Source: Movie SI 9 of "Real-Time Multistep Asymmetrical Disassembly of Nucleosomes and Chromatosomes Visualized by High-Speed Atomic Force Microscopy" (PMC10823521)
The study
The authors scan single nucleosomes (DNA wrapped around a histone core) lying on bare mica in dilute buffer at room temperature, and follow the core and the two DNA arms over time.

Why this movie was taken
It is a control for the effect of the scanning tip. The nucleosome, made with Xenopus laevis histones on DNA carrying the 601 positioning sequence, was treated with dimethyl suberimidate (DMS), which links histones to each other. It was scanned for several minutes while the tip force was varied through the amplitude set point. Single panel, no fluorescent marker: colour shows height, from dark blue (low) to red (high), with a scale at right, probably in nm. The upper limit of the scale differs between frames. The compact body is the histone core; the thin strands are the DNA arms. The study used 1 or 2 frames per second; no clock or scale bar is printed, and the times of force changes are not marked.

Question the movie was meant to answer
How do the core and DNA arms of a nucleosome with cross-linked histones behave during prolonged scanning at varying tip force?

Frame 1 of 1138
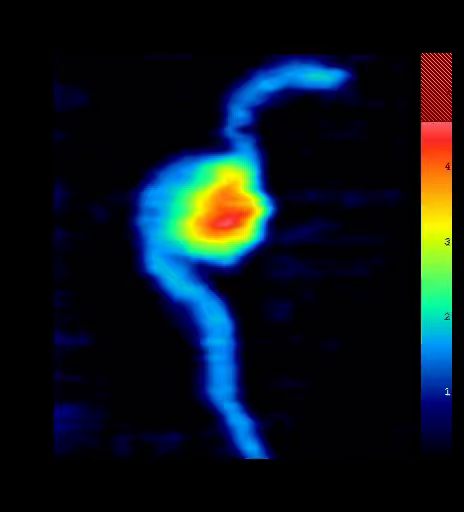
The system is one nucleosome, in which an octamer of histones (two each of H2A, H2B, H3 and H4) normally holds about 147 bp of DNA in roughly 1.65 left-handed turns through many separate contacts with the phosphate backbone. Because these contacts are individually weak, DNA near the entry and exit sites can peel off and rebind, and in ordinary nucleosomes H2A–H2B dimers can also leave. Here DMS bridges lysines on neighbouring histones, which should hold the octamer together without necessarily fixing DNA to it. Varying the tip force therefore asks whether scanning itself can break up the core or strip and move the DNA.

At the start the particle is assembled: a single compact core rises to about 4.5 nm, against roughly 1.5 nm for the arms, as expected for bare duplex on mica. One arm ends freely after a short curve; the other is longer and runs out of the scanned area. The longer arm seems to continue along the core's flank as a band at DNA height, well below the summit. Probably part of the outer turn has already unwrapped and lies on the mica, although an arm merely resting against a wrapped core would look similar. The core's off-centre summit may reflect tilt or uneven wrapping.

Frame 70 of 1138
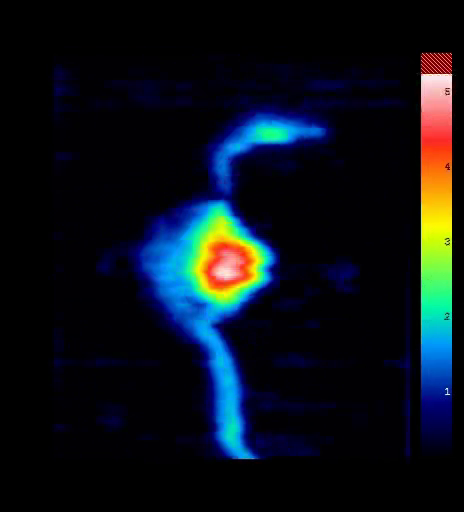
The cross-linked octamer stays in one piece through this first stretch of scanning. The core remains a single body, no fragment separates from it, and both arms stay associated with it. Its summit mostly lies between about 4.2 and 5.3 nm, with single scans above that and one as low as 3.8 nm, and shows no lasting trend. At that low scan, near frame 65, both arms thin abruptly from about 2 to 1–1.3 nm and the core's footprint shrinks by about a third. The core is back above 5 nm within about four frames, while the arms stay thin. An abrupt change shared by core and DNA probably marks a change in tip force or height reference, rather than loss of histones.

The DNA is more mobile than the protein. The low band along the core's flank has blurred from a strand into a broad shelf, and the long arm now leaves closer beneath the core. Probably this peripheral DNA is shifting between weak contacts with histones and mica faster than a scan can resolve, though tip-driven sweeping could look the same. The short arm keeps its hooked shape and roughly its length, arguing against substantial further unwrapping there. The whole particle's displacement is probably stage drift.

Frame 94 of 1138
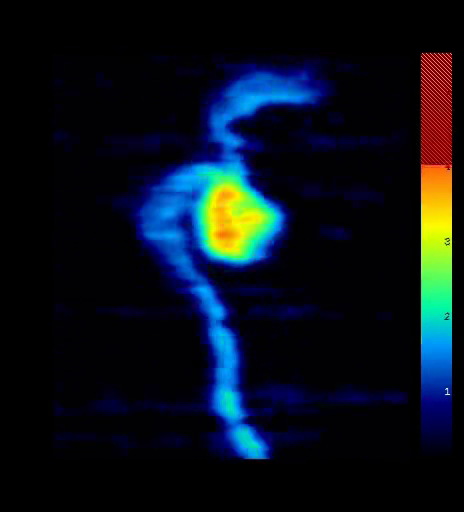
The DNA beside the core now shows itself more clearly as a mobile loop. The long arm leaves the core close to the short arm's exit, bows out along the flank and continues away, with a gap at mica level between loop and histones. That gap opens, partly fills and reopens, so the DNA is probably swinging on the mica or briefly touching the core again. This favours DNA over spreading protein, and it is probably a released stretch of outer turn. Still, arms leaving the core side by side are also compatible with a well-wrapped nucleosome, so the loop could be linker DNA that had only rested against the histones. Tip sweeping may contribute to its motion. The short arm's near-core segment flexes without clear lengthening.

The core drops quickly from its tall scans near 5.2 nm to a usual height of about 4.6 nm, with brief lows of about 4.1 and now 4.0 nm, where its single summit becomes a ridge with a lower lobe. Because the arms do not fall in step, a shifted height reference explains these lows less well than the earlier shared drop. Probably the octamer tilted or flattened for a moment, or a harder-tapping tip compressed it more than DNA. No piece separates, so histone loss is not evident; the cross-linked core still seems intact.

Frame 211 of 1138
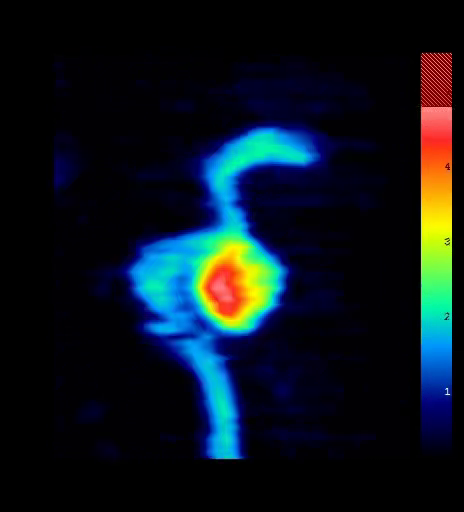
The cross-linked octamer recovers its height, so the earlier drop was reversible and not a lasting collapse or loss of histones. The core climbs from about 4 nm back to roughly 5 nm, dips again to near 4 nm late in the interval, and now stands near 4.8 nm, always as one body with no separated piece. Such reversals fit elastic compression by the tip, rocking on the mica, or a shifting height reference; DMS bridges would help a squeezed core spring back, though this movie alone cannot show that they do.

The released DNA loop keeps changing shape while both arms stay attached. It rounds out, kinks into a sharper corner with a clear gap beside the histones, and now blurs into a streaked, DNA-height sheet filling most of that gap. Because the arm beyond stays sharp, the loop itself is probably swinging during the scan, driven thermally or by the tip, rather than rewrapping stably. The short arm keeps its hook and approximate length, so progressive unwrapping there is not evident.

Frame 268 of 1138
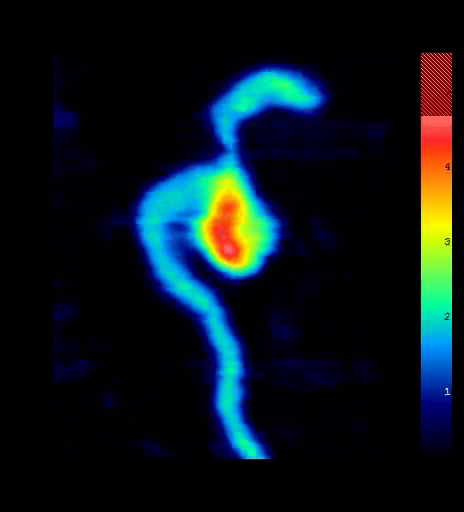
The released DNA stays off the histones and settles from a blurred sheet into a mostly well-defined loop. It first lies close along the core, then swings outward with a clear gap, and now leaves the core at a slant into the long arm. This supports lateral swinging rather than stable rewrapping. The DNA is sharp farther along but still broad where it joins the core, so motion is probably greatest near the exit site; pinning by mica could steady the rest.

The cross-linked octamer remains one body, its height moving between about 4.1 and 5.1 nm without net loss. Low arms accompany several of the dips, including the deepest, again pointing to tip force or height reference. The core's high ridge now stretches toward the shared DNA exit and its outline tapers there. Probably the particle has tilted or DNA is crossing at that site; tip distortion is possible, and no histone departure is seen. The short arm keeps its hook and near-constant length.

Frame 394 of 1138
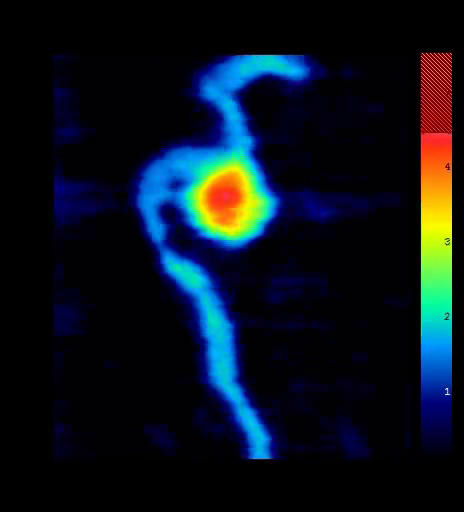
The cross-linked core keeps changing apparent shape without losing mass. Its elongated ridge and tapered end give way to a rounder body with a compact summit. Its height stays mostly near 4.4–4.8 nm, with single scans up to about 5.1 and no lasting change. The earlier taper was therefore reversible, which fits rocking or tip distortion better than lasting rearrangement. A sharp point briefly juts from the flank opposite the loop and then vanishes. It is probably the tip dragging the particle, or a short-lived excursion of DNA or protein; no histones visibly leave.

The released DNA remains unwrapped, and its motion now reaches farther along the long arm. Where loop meets arm, the strand appears displaced and interrupted, then rejoins as a thin neck. The DNA probably jumped sideways between scan lines rather than breaking. A narrow, DNA-height bridge now crosses the gap to the core, suggesting brief contact or two loop positions caught in one scan, not stable rewrapping. The short arm's near-core DNA also jumps: it streaks repeatedly, looks cut and offset near frame 325, and rejoins soon after. Its hook persists, with no clear further unwrapping.

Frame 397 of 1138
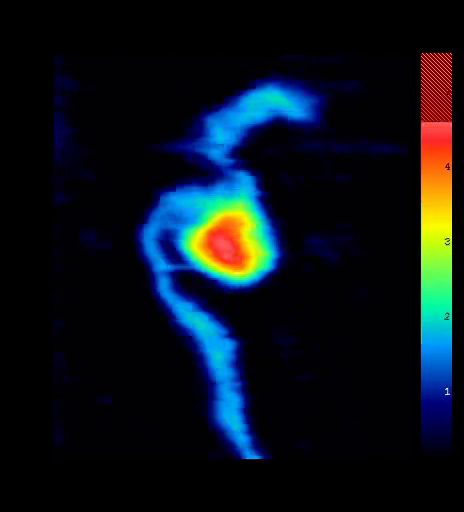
The released DNA keeps switching position without stably rewrapping, and the short arm jumps again. The bridge from loop to core clears, leaving a continuous gap, so that contact was brief. DNA-height signal then refills the gap nearest the shared exit, and only a hairline crosses farther along. That line is about one scan line thick, so it is probably a momentary DNA excursion or tip drag. The long arm's thin neck is continuous again, supporting the earlier reading that it had not broken.

The short arm develops a kink and then a faint, offset neck just above the core, with a sideways streak nearby. Its near-core DNA probably jumped between scan lines, as before, by thermal motion or a push from the tip; the hook persists, so breakage is less likely.

The cross-linked octamer stays whole. Its summit briefly looks two-lobed, then becomes a slanted ridge near 4.6 nm, and the opposite flank's point recedes. This reversible change fits rocking or tip distortion, with no visible histone loss.

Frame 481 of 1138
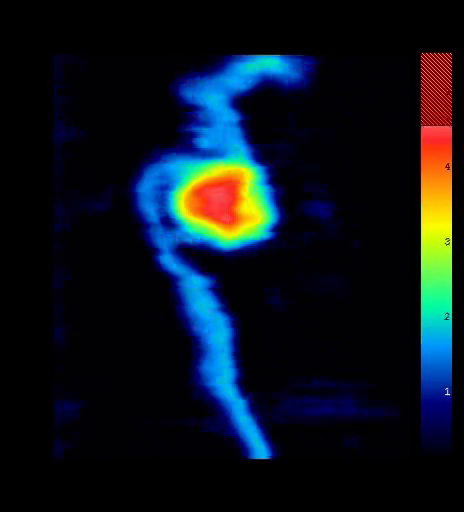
The cross-linked octamer goes through its largest shape change so far and recovers. Partway through, for about 30 frames (429–457), the core repeatedly stretches toward the shared DNA exit into a lobed form, with a lobe 3 nm or more high leading away from a displaced summit. It is compact again for a few scans in between. The short arm's exit shifts toward the loop while the lobe is present, and the summit falls once to about 3.8 nm while the arms keep their height near 1.7 nm. A height-reference shift therefore explains this poorly. The lobe becomes a streaked shelf and the core is compact again soon after, ending as a broad plateau near 4.5 nm. Streaking means something moved between scan lines: probably the core rocked or was dragged by the tip, or DNA crossed over DNA or histones at the exit. Partial loosening of histones can't be excluded, but nothing separates and the height returns, so histone loss is not evident.

The short arm's kink straightens into a continuous neck, confirming that it had not broken. The near-core part then alternates between narrow and broad, streaked forms, so it is probably swinging from its attachment without clear lengthening. The loop opens a clean gap, then ends close to the core, touching or nearly touching its lower flank; earlier contacts there were brief, so stable rewrapping is not shown.

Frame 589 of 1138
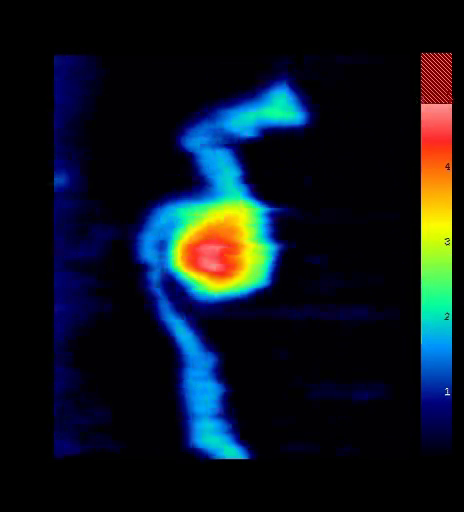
The cross-linked octamer holds together through this stretch, without the large stretching seen before. Its height is mostly about 4.6–5.1 nm, with brief scans from about 4.3 to 5.3, no lasting loss, and it now stands near 4.8 nm. The summit stays on the side nearest the loop, with a lower shoulder opposite, so the core probably keeps a tilted pose. The point on that opposite flank reappears, rounds off, then returns as line-thin spikes, which suggests tip drag rather than histones leaving.

The released DNA again fails to rewrap. Its junction with the long arm breaks into streaks early on, then rejoins, and the gap reopens where the loop had approached the core's lower flank. That contact was therefore brief. The loop then settles into a smoother arc, probably steadied by mica, and now lies close to the core again.

The short arm, its free end now in view, sharpens its bend, with a small offset there, and its end flares into a wedge. The end is probably pivoting between scan lines; the near-core segment shows no clear lengthening.

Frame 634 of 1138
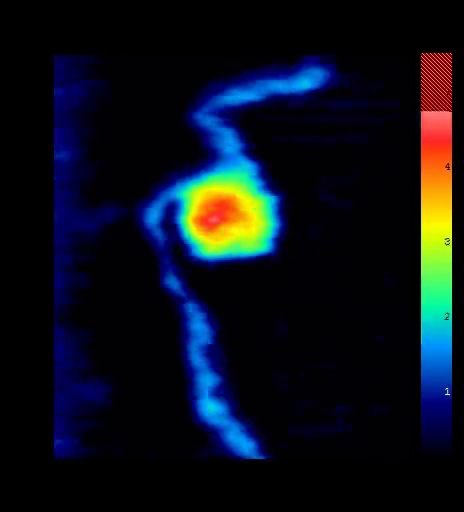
The cross-linked octamer stays in one piece while core and DNA first rise, then drop together. The core's broad summit climbs from about 4.8 to 5.3 nm, falls to about 4.5, and after a small local peak near 5 nm ends as a narrow summit near 4.7 on a lower shoulder. The arms, about 2 nm high early on, end thinner and nearer 1.3 nm. A shared drop suggests harder tapping or a shifted height reference, not histone loss. The local peak rises while the arms stay low, so it probably reflects rocking or brief tip drag. A line-thin streak near the short arm's exit also vanishes.

The released DNA again fails to rewrap: a gap reopens beside the core and persists, ending the close approach seen last time. The loop narrows and bends more sharply, and its junction with the long arm becomes faint and kinked, probably from swinging between scan lines. The short arm's end loses its wedge, and its near-core neck thins and recovers, without clear lengthening.

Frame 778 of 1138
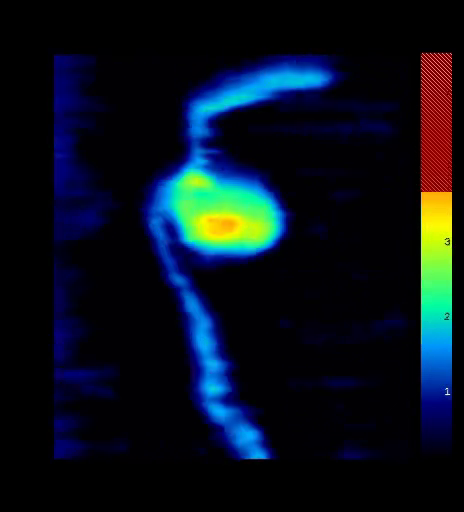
The cross-linked core now switches abruptly between two forms, and the short arm's exit switches with it. The compact body first sinks from about 4.7 to 4 nm, while one scan near frame 635 catches the exit displaced. Then, within two frames, the exit jumps toward the loop and the core drops to 3.4 nm as two joined lobes, the smaller at the exit. This form lasts about 80 frames (643–723) near 3.5 nm, once as low as 3.2. The core next returns to a compact body, mostly 4–4.9 nm, for some 35 frames, then flips back within two frames and is now lobed at about 3.7 nm.

The arms keep about the same height, near 1.7–1.8 nm, in both forms, so a height-reference shift cannot explain the switch; in one compact scan (frame 755) where core and arms sank together, it can. Linked jumps of DNA exit and core height suggest one cause. The octamer may have tipped or turned on the mica, or partly opened with DMS bridges holding its parts, or DNA may slip over the histones at the exit; tip force may drive any of these. Full height returns, so lasting histone loss is unlikely, and a low patch that appears briefly on distant mica was not seen leaving the core.

The short arm's neck is now thin and streaked, probably from swinging. The loop lies against the lobed core for most of the long lobed phase, probably because the lobe spreads toward it, and a narrow gap reopens after compaction, so stable rewrapping is still not shown.

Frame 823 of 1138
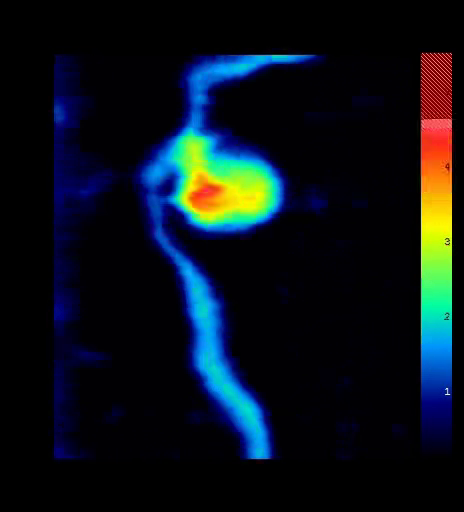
The cross-linked octamer stays in the lobed form throughout this interval, and only the last scan shows a tall summit. The core fluctuates between about 3.3 and 4.3 nm, typically 3.7, much as in its earlier lobed phase. It stood at about 3.8 nm two frames ago and now reaches about 4.6, so one scan cannot yet be called a recovery. The arms stay near 1.7 nm. The lobe at the short arm's exit persists, ending as a narrow ridge 2.5–3 nm high that runs from the arm into the summit. That height and continuity suggest DNA crossing DNA or lying over histones, though a displaced, still-tethered histone part remains possible. No piece separates, so lasting histone loss is not evident.

The short arm's near-core DNA kinks sideways, breaks into a zigzag, then straightens, so it was probably swinging between scan lines rather than severed. Its exit stays shifted toward the loop, as expected while the lobe persists. The loop lies close to the core, then bows out from the lobe, enclosing a clear gap with one thin contact across it; stable rewrapping still fails. The short arm's end has drifted out of view, so its full length can't be judged.

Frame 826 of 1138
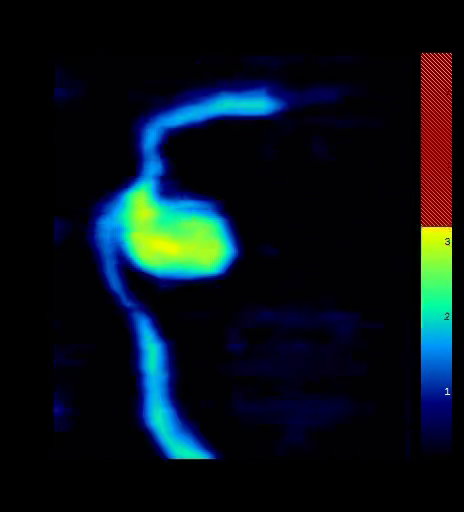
The cross-linked octamer's tall summit vanishes within three frames, so it was a momentary excursion on an otherwise low, lobed core. The core is back at about 3.2 nm, near the bottom of the range it held before that scan. The lobe at the short arm's exit stays near 3 nm and the arms are no lower, so a height-reference shift fits poorly. The outline spreads little. Probably the particle rocked up for one scan, or the tip briefly dragged it or DNA over it. A change in tip force remains possible. No piece separates, so histone loss is not evident.

The loop now touches the lobe, and DNA-height signal fills the upper gap while the lower gap stays open. This is probably another brief contact or swinging rather than rewrapping. The short arm's free end is back in view with its hook intact, so substantial unwrapping there is not evident. Both arms moved together with the core, which points to recentring of the scan or stage drift rather than sliding along the DNA.

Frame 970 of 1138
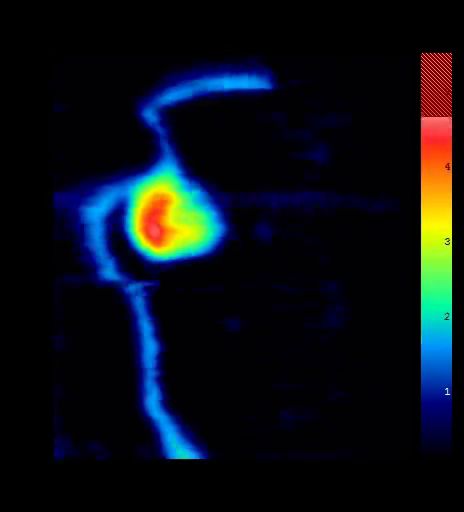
The cross-linked octamer leaves its lobed form and becomes compact again, the second such sustained recovery, and the change is a step. For about 105 frames the core stays low as two joined lobes, mostly 3.2–3.7 nm, with a low near 3.1 and a few single scans above 4. Then, within two frames (931–933), it rises from about 3.6 to 4.5 nm and the short arm's exit jumps back away from the loop. It flickers between the two forms for about ten frames, then settles compact from about frame 945, at roughly 4.1–4.8 nm. The arms end thinner than they began, so a height-reference shift cannot explain this. Long dwells with fast flips and flickering suggest switching between two poses, possibly helped by a step in tip force. Probably the particle tipped upright or a partly opened octamer closed, with DMS bridges keeping its parts together. The summit again sits beside the loop with a lower shoulder opposite, as in its earlier compact pose, so lasting histone loss is unlikely.

A gap beside the core is open for much of the lobed phase and remains as the core compacts, leaving the loop bowed outward, again without stable rewrapping. The short arm's neck nearly vanishes, then rejoins and bends sharply, while the long arm zigzags, straightens and ends offset beside the loop; both probably swing between scan lines.

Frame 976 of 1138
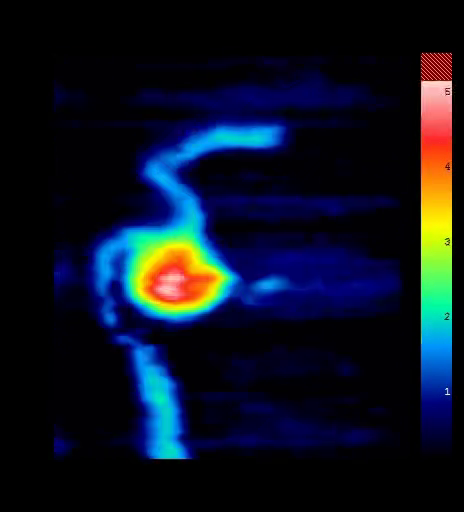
The cross-linked octamer keeps its compact, tilted pose for most of this interval, then rises abruptly with the DNA. Its summit first slips from about 4.7 to 4.0–4.3 nm, still on the loop side with the lower shoulder opposite, then reaches about 5.1 nm in the last frame. The arms also become taller and broader, near 2 nm in places, and the mica becomes streaked. This shared change suggests a softer tap, poorer tip tracking or a shifted height reference, rather than reassembly of the core.

The opposite flank sharpens into a point, and a small patch at DNA height appears beyond it along the same scan lines. It is probably tip overshoot or a brief DNA excursion; a displaced histone piece can't be excluded, but the core shows no matching loss.

The loop's offset junction heals into a smooth curve, then breaks again, so the DNA was not severed. The loop ends nearer the core with a narrow gap remaining, while the short arm's neck swings away from the loop without clear lengthening.

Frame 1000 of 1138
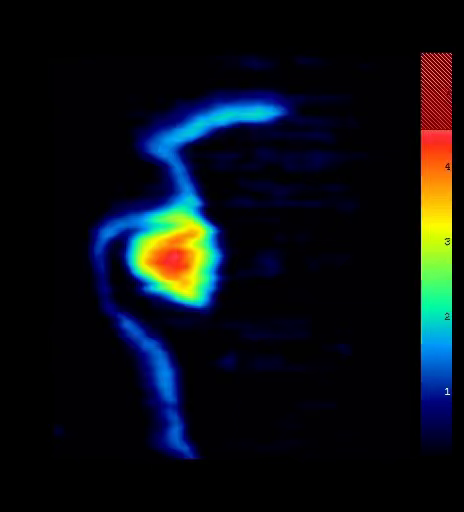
The cross-linked octamer stays whole and keeps its compact pose, but by the end it is unsteady under the tip. Within four frames the summit falls from about 5.1 to 4.3 nm, and the flank's point and the patch beyond it disappear without visible damage to the core. That favours tip overshoot or a brief DNA excursion over a lost histone piece. The core then climbs to about 4.9 nm and drops to about 4.5. The arms thicken to just over 2 nm and thin with it, so this slower swing probably reflects tip force or the height reference.

In the last frames the core's outline turns jagged and angular, with a ridge toward the short arm's exit. It probably rocked or was dragged between scan lines, although DNA shifting at the exit could contribute.

The loop rejoins the long arm, confirming again that it was not severed, and ends thin and smooth with a wider gap beside the core. It therefore still has not rewrapped. The short arm keeps its hook and approximate length.

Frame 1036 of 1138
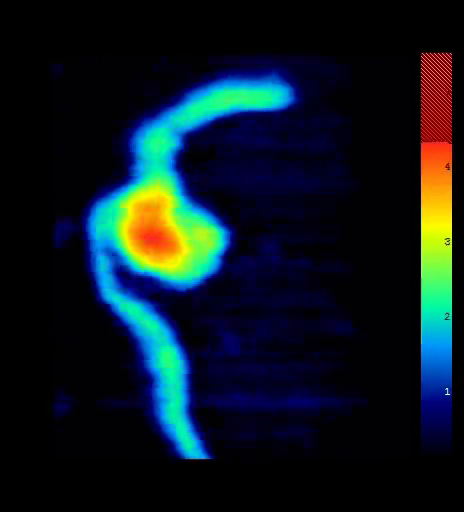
The cross-linked octamer returns to a lobed form, its third sustained spell, and this time the arms change with it. Within a few frames of the start (by 1003) the short arm's exit shifts toward the loop again, less far than before. The core falls unevenly from about 4.5 to 3.5 nm over some 12 frames and breaks up into several low bumps, with one tall scan of 4.5 nm in between, then returns to about 4.1 nm six frames later. The arms thicken past 2 nm in that tall scan and thin to about 1.4 nm as the core drops after it. Core and arms dip and rise together once more just before the end, where the core reaches 4.3 nm. So tip force or the height reference probably explains much of this scan-to-scan change. It explains the lobe and the shifted exit less well: the particle probably tipped, or histones partly opened while DMS bridges held them.

The lobe at the short arm's exit starts separated from the summit by a dip, then fuses into a ridge nearly 4 nm high, with a notch and lower shoulder opposite. DNA lying over histones or a shifted, tethered histone part could explain it; nothing visibly leaves.

The short arm's neck and the long arm's junction streak apart, then rejoin. The loop now presses against the lobe, but a lower gap persists, so stable rewrapping is not shown.

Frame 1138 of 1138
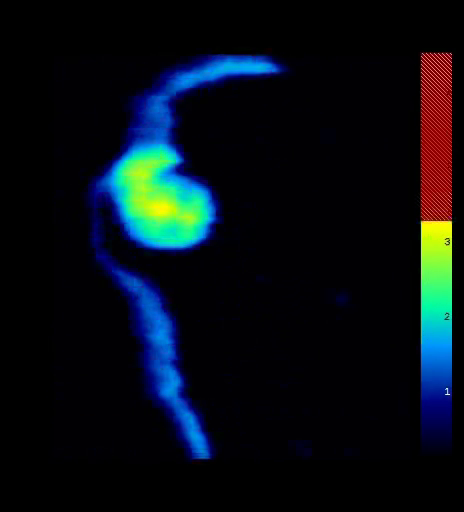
The cross-linked octamer ends the scan in the lobed form, still in one piece with both DNA arms attached. Its typical height declines only slightly, from about 4.0 to 3.8 nm. Around this, core and arms rise and fall together from scan to scan, the core between about 3.1 and 4.6 nm. In the deepest low, near frame 1079, the arms sink to about 1 nm, yet the core is back at 4.0 nm two frames later. The last summit, about 3.3 nm, follows scans of 4.0 and 3.8 nm, and the arms again thin with it. It is therefore probably another passing low from harder tapping or a shifted height reference, not a new collapse or histone loss.

The core's summit splits into a curved ridge, and in the last scan a sharp notch cuts between the body and the lobe at the short arm's exit. DNA crossing over histones, or a partly opened octamer held by DMS bridges, could produce this; tip drag may sharpen the notch.

The loop's junction with the long arm shifts and rejoins, and its gap beside the core opens and closes, with the loop now thin and clear of the core except near the lobe. The short arm keeps its hook. So over this scan the DNA stays mobile without stable rewrapping, while the histones deform without visibly separating. Crediting DMS for that cohesion would require comparison with uncross-linked nucleosomes.

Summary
A nucleosome stores DNA by wrapping it around a histone octamer through many weak contacts, so its outer DNA can peel away while the protein core persists. Here DMS bridges histones but need not lock DNA to them. At frame 1 a DNA-height band lay along the core, and by frame 94 it was a distinct loop of the long arm. It was probably released outer turn, though linker DNA that had only rested against the core could look similar. The loop swung, touched the core and reopened to the end, without stable rewrapping.

The core stayed mostly about 4.3–5.1 nm high through frame 634 (about 5–11 min at 1–2 frames per second), with a short lobed spell at frames 429–457. It then switched between a compact body, mostly 4–5 nm, and a lobed form, mostly 3.2–4 nm: lobed at 643–723, compact at about 725–761, lobed at 763–931, flickering to 943, compact at 945–1001, and lobed in a milder form from 1003 to the end, near 3.8 nm. The main flips took about two frames. Both arms stayed attached. Tilting, tip compression or partial opening could explain the switching.

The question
The movie answers the question partly. The cross-linked core deformed repeatedly but did not visibly come apart or lose a lasting piece, and twice regained its compact form after long lobed spells. The last scan was low (3.3 nm), but a similar one-scan low at frame 1079 recovered within two frames. The DNA arms stayed attached and mobile: loop and necks streaked, apparently broke and rejoined (frames 325, 394–397, 970–1000), without clear progressive unwrapping of the short arm. The core therefore survived this scan largely whole, but not rigidly. Because force steps are unmarked, no change can be tied to a given force. Shared changes of core and arms (frames 63–65, 755, 1003–1138) probably reflect force or height reference; the large flips at 641–931, with arm height nearly unchanged, are poorly explained by a reference shift. In another movie of this study, apparently without cross-linking, one core sank and broke into low pieces. That contrast is suggestive, but single particles under unmatched conditions cannot show that DMS provided the cohesion.

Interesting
1. The loop is one-sided: the long arm's loop keeps reopening while the short arm keeps its hook (frames 94–1138). The two halves of 601 unwrap asymmetrically under pulling force in other work (PMC9388122), but mica may have trapped one side, or the loop may be linker. The pattern is clear, the cause is not. Test many particles with end-labelled or reversed 601 DNA, and vary salt or surface.

2. The core behaves like a two-state system after about frame 640, with dwells of tens to over a hundred frames and fast flips. Other work describes a cross-linked octamer as rigid, yet not linked to its DNA and unable to move along it (PMC5889399). The switching could then mean tilting of a rigid body, or incompletely linked histones opening and closing. I am confident of the switching, unsure of its cause. Record force with each frame, check linkage on gels, and compare with intra-octamer FRET in solution.

3. The short arm's exit jumps toward the loop as the core becomes low and lobed, and back on compaction (frames 641–643, 761–763, 931–933). Exit position and core height are strongly correlated after frame 600 (r about 0.7), but exit and arm height are not. DNA crossing or core rotation could couple them. Rotate the scan direction, image faster, and mark DNA exit or histone sites.

